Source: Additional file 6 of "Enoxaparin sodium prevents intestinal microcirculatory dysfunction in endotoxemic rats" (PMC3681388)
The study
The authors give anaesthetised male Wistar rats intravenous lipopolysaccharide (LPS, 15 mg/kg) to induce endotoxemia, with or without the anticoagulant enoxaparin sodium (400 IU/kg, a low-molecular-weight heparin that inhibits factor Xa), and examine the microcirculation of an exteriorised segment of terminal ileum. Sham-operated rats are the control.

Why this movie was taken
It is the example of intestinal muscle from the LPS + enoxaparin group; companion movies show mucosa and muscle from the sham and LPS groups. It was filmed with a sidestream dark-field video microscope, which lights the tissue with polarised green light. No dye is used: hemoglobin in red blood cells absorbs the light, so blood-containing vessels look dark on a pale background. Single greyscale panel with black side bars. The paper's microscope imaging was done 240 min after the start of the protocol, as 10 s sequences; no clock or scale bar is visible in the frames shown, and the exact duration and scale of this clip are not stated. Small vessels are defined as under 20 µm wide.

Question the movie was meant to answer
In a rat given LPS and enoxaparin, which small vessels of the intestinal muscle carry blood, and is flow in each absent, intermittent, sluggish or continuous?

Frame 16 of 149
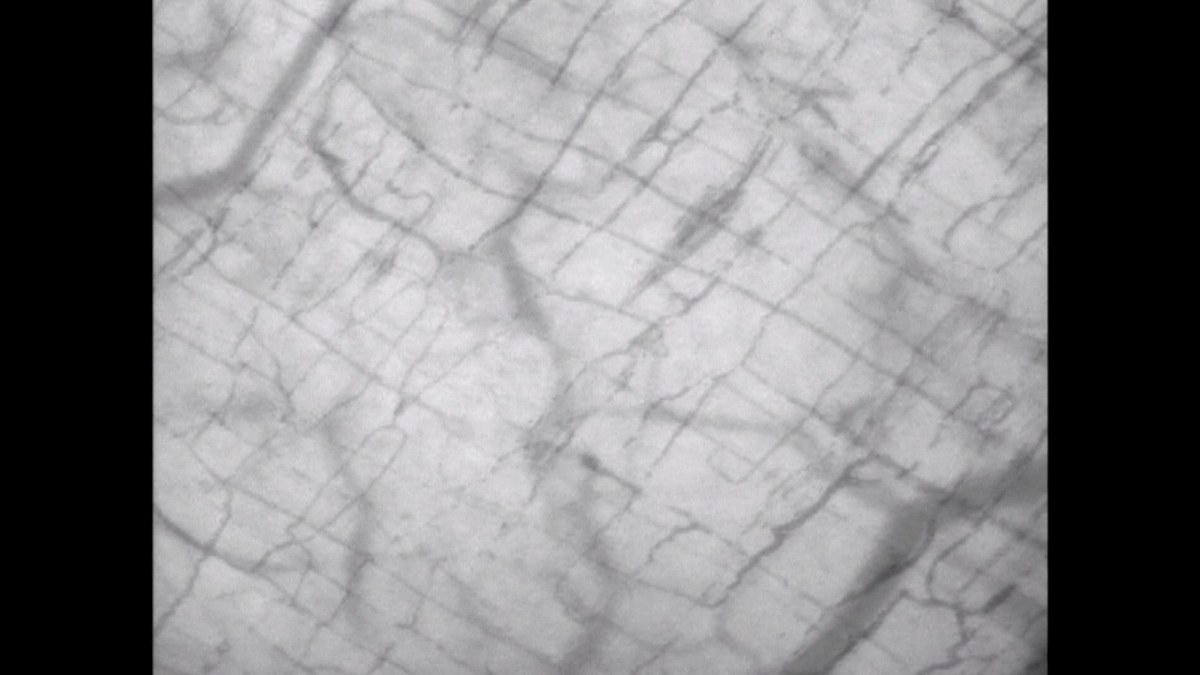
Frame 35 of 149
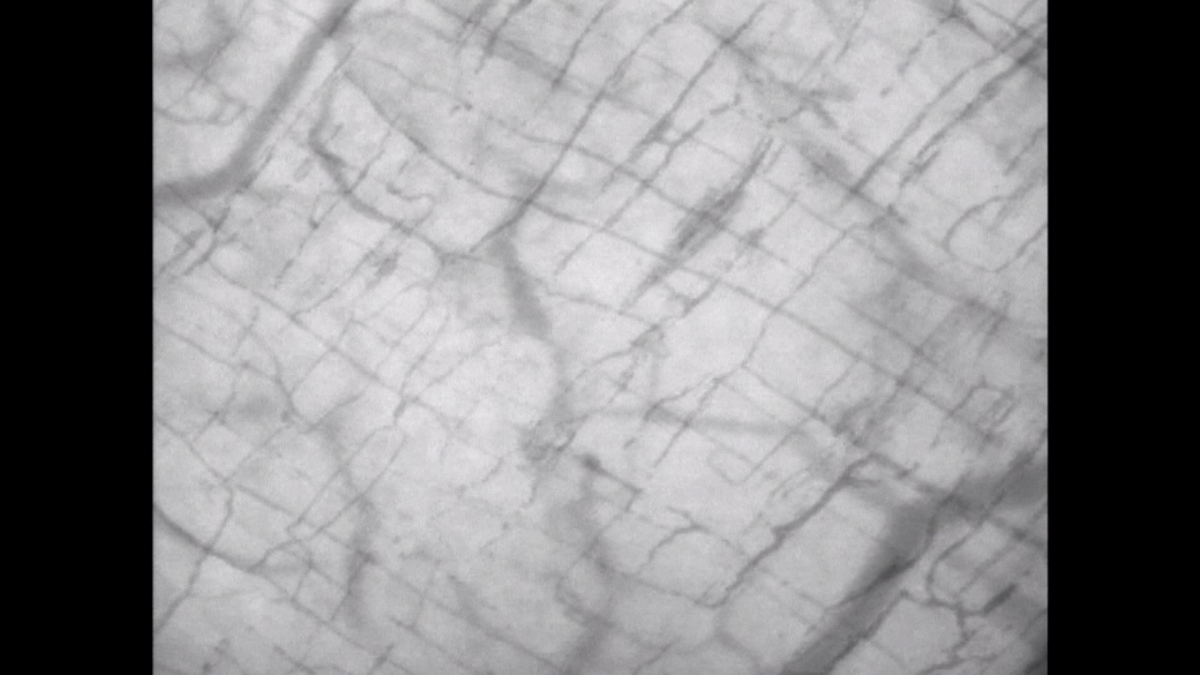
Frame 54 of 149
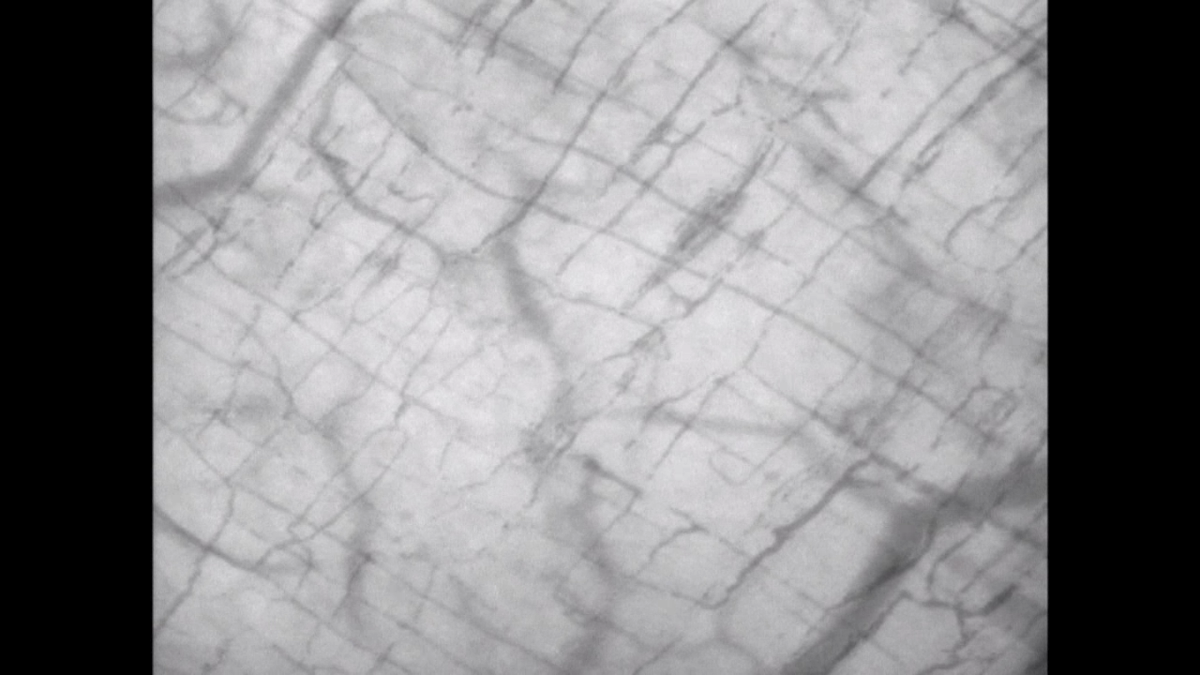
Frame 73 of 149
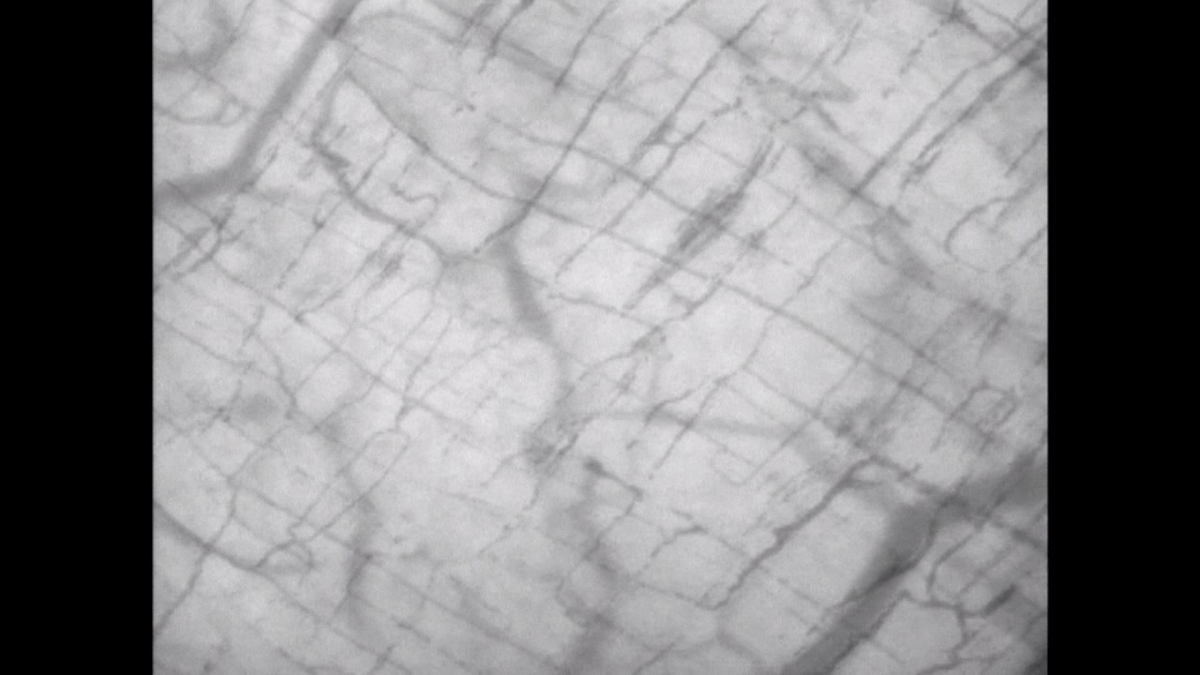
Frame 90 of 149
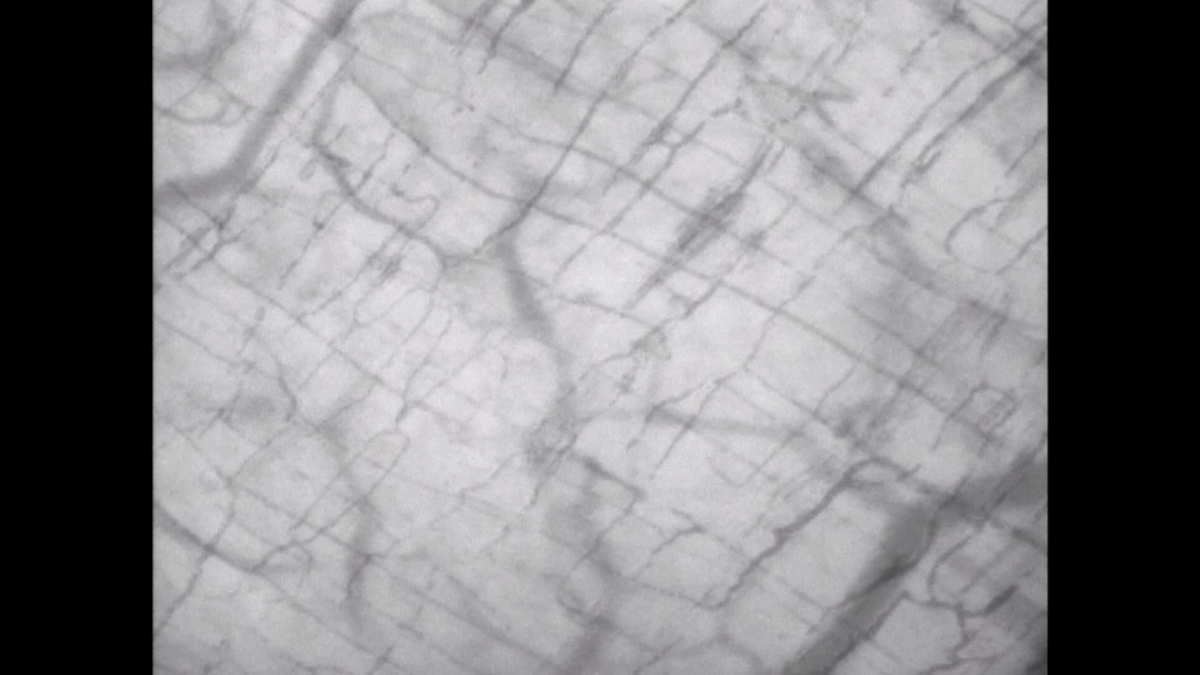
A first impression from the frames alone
Sister branch carries long plasma stretches while it is slow, which fits red-cell partitioning better than simple unloading of resistance. Tracking notes report a long plasma stretch in the sister branch when it slowed to about 0.35 width per frame (frames 16-35), and a new one entering near 0.4 (frames 124-136). If fewer red cells simply lowered resistance, the plasma-rich branch would be expected to speed up. At bifurcations generally, the slower daughter tends to receive disproportionately few red cells (plasma skimming). I infer that slowing came first and lowered the branch's hematocrit, with the cause elsewhere. Only two episodes support this, so it is suggestive.

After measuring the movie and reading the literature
Plasma gaps arrive ready-made from upstream
At one capillary fork in the gut muscle of one rat given LPS and enoxaparin, all six clear plasma gaps entering a side branch followed gaps already travelling in the feeding vessel, so the branch's slowing, which did come before several of them, is not needed to explain them.

What could not be tested comes first: no fork in another movie could be measured. The one sham fork tried showed no resolvable red-cell streaks, and the LPS muscle film had no moving fork that stood out. Everything below is one fork in one rat.

Red cells reach this fork through one feeder and leave through two daughters: the C-shaped capillary and a sister running toward the blurred trunk. The first reader was right that long pale stretches enter the sister near frames 12-17 and 129-136, and that the sister is then slow, about 2.4-2.9 pixels per frame. The reader also has some support on order: speed had fallen before each of the four slow gaps.

The inference that slowing emptied the sister is nevertheless not supported. All 6 of 6 clear gaps in the sister follow a gap in the feeder, against 2.7 expected by chance and none of 119 shifted controls reaching 6; with a looser threshold this weakens to 8 of 10, p=0.10. The delays are ordered along the vessel: 45, 30 and 15 pixels upstream lead by 7, 5 and 4 frames. A focus or lamp change would be simultaneous, and the zero-lag correlation is about zero. The sister's darkness tracks the feeder's one-for-one (slope 1.09), and what is left does not depend on the sister's speed (r=0.18, p=0.49). This meets the reader's own condition that the stretches already exist in the parent. The other two conditions are not met cleanly: 4 of 6 gaps do enter in slow phases and one is clearly fast, too few to decide; and slowing does precede the slow gaps. The excess of gaps in slow frames is itself not significant (p=0.12).

Simple unloading is not supported either: the sister had already sped up before the gap at frame 72, and its content does not predict its speed.

The C-shaped branch behaves more as the reader expected. While it was slow, in frames 67-106, it became almost cell-free and stayed so after feeder and sister had refilled. Its cell content, once the feeder is allowed for, follows its share of the daughters' speed (r=0.65, p=0.017), but not significantly its own speed (p=0.10), and the two daughters' opposed speeds are not significant (p=0.10). It is one episode. Flow switching with uneven red-cell division is inferred; the cause of the speed changes is untested.

None of the paper's five figures or the passages read reports red-cell partition. The nearest papers opened describe fluctuating daughter speeds at cortical capillary forks and the Zweifach-Fung effect. The remaining result is an ordinary example of known behaviour.

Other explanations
(1) Reader: slowing first, then plasma skimming in B. For: speed fell before 4 of 4 slow gaps; 4 of 6 gaps enter slow. Against: 6 of 6 gaps already in the feeder, B/feeder slope about 1, residual unrelated to speed, one clearly fast gap. About 15% as a main cause; modest amplification is not excluded. Slowing may accompany feeder gaps without making them.
(2) Simple unloading of resistance: for, B rises to 5-6 px/frame around the gap at 72. Against, speed was already 5.1 in the frames before it and B content vs speed r=-0.20, p=0.67. About 15% as contributor.
(3) Flow switching between daughters with uneven red-cell division, explaining pale C: about 60%. For: C residual vs speed share p=0.017. Against: B vs C speed r=-0.63 is not significant (p=0.10), C own-speed residual p=0.10, C slow-half gap excess p=0.13.
(4) Artefact: brightness step at frames 90-91 matches no B gap; ordered delays. Under 5%.
(5) Drug or endotoxin effect: no comparable fork measured elsewhere; cannot tell.

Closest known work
Nearest opened: PMC6750893 (passages). Mouse cortex, in vivo velocities at divergent capillary forks plus simulation: similar daughter velocities, negatively correlated daughter velocities from alternating red-cell distribution (simulated), unequal partition as the cause of hematocrit heterogeneity. Same: fork, opposed daughter speeds, uneven cells. Differs: here individual gaps are followed from feeder to daughter in gut muscle, at one fork.
PMC10385109 (passages): microfluidic ladder; states the Zweifach-Fung effect (low-flow branch loses hematocrit) and deviations from it. Same principle as C; in vitro.
Left as new: only one example in this tissue, with no new principle.
Not opened, listing only: PMC7571285, PMC5114676, PMC6941945, PMC13351919. Kiani 1994 is cited inside PMC6750893 and was not read.

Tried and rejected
First shear-variance speed for B had contrast barely above shuffled data (1.86 vs 1.57), with jumps to 16 px/frame; replaced by frame-pair tracking checked on a planted pattern. Lagged speed-content correlation for B: best r 0.53 at the window edge, null95 0.64. Whole-branch content vs speed null for both daughters. Slow-half gap excess not significant for B (p=0.12) or C (p=0.13). My draft statement that the first gap preceded the slowing was wrong as put: speed was already falling (4.3 to 3.7) when it entered, though the slowest phase came later. First feeder trace beyond 55 px followed non-flow structure. Traced crossing capillary D1/D2 correlates weakly with feeder (0.18-0.20). Sham fork kymographs show registration jumps and no streaks.

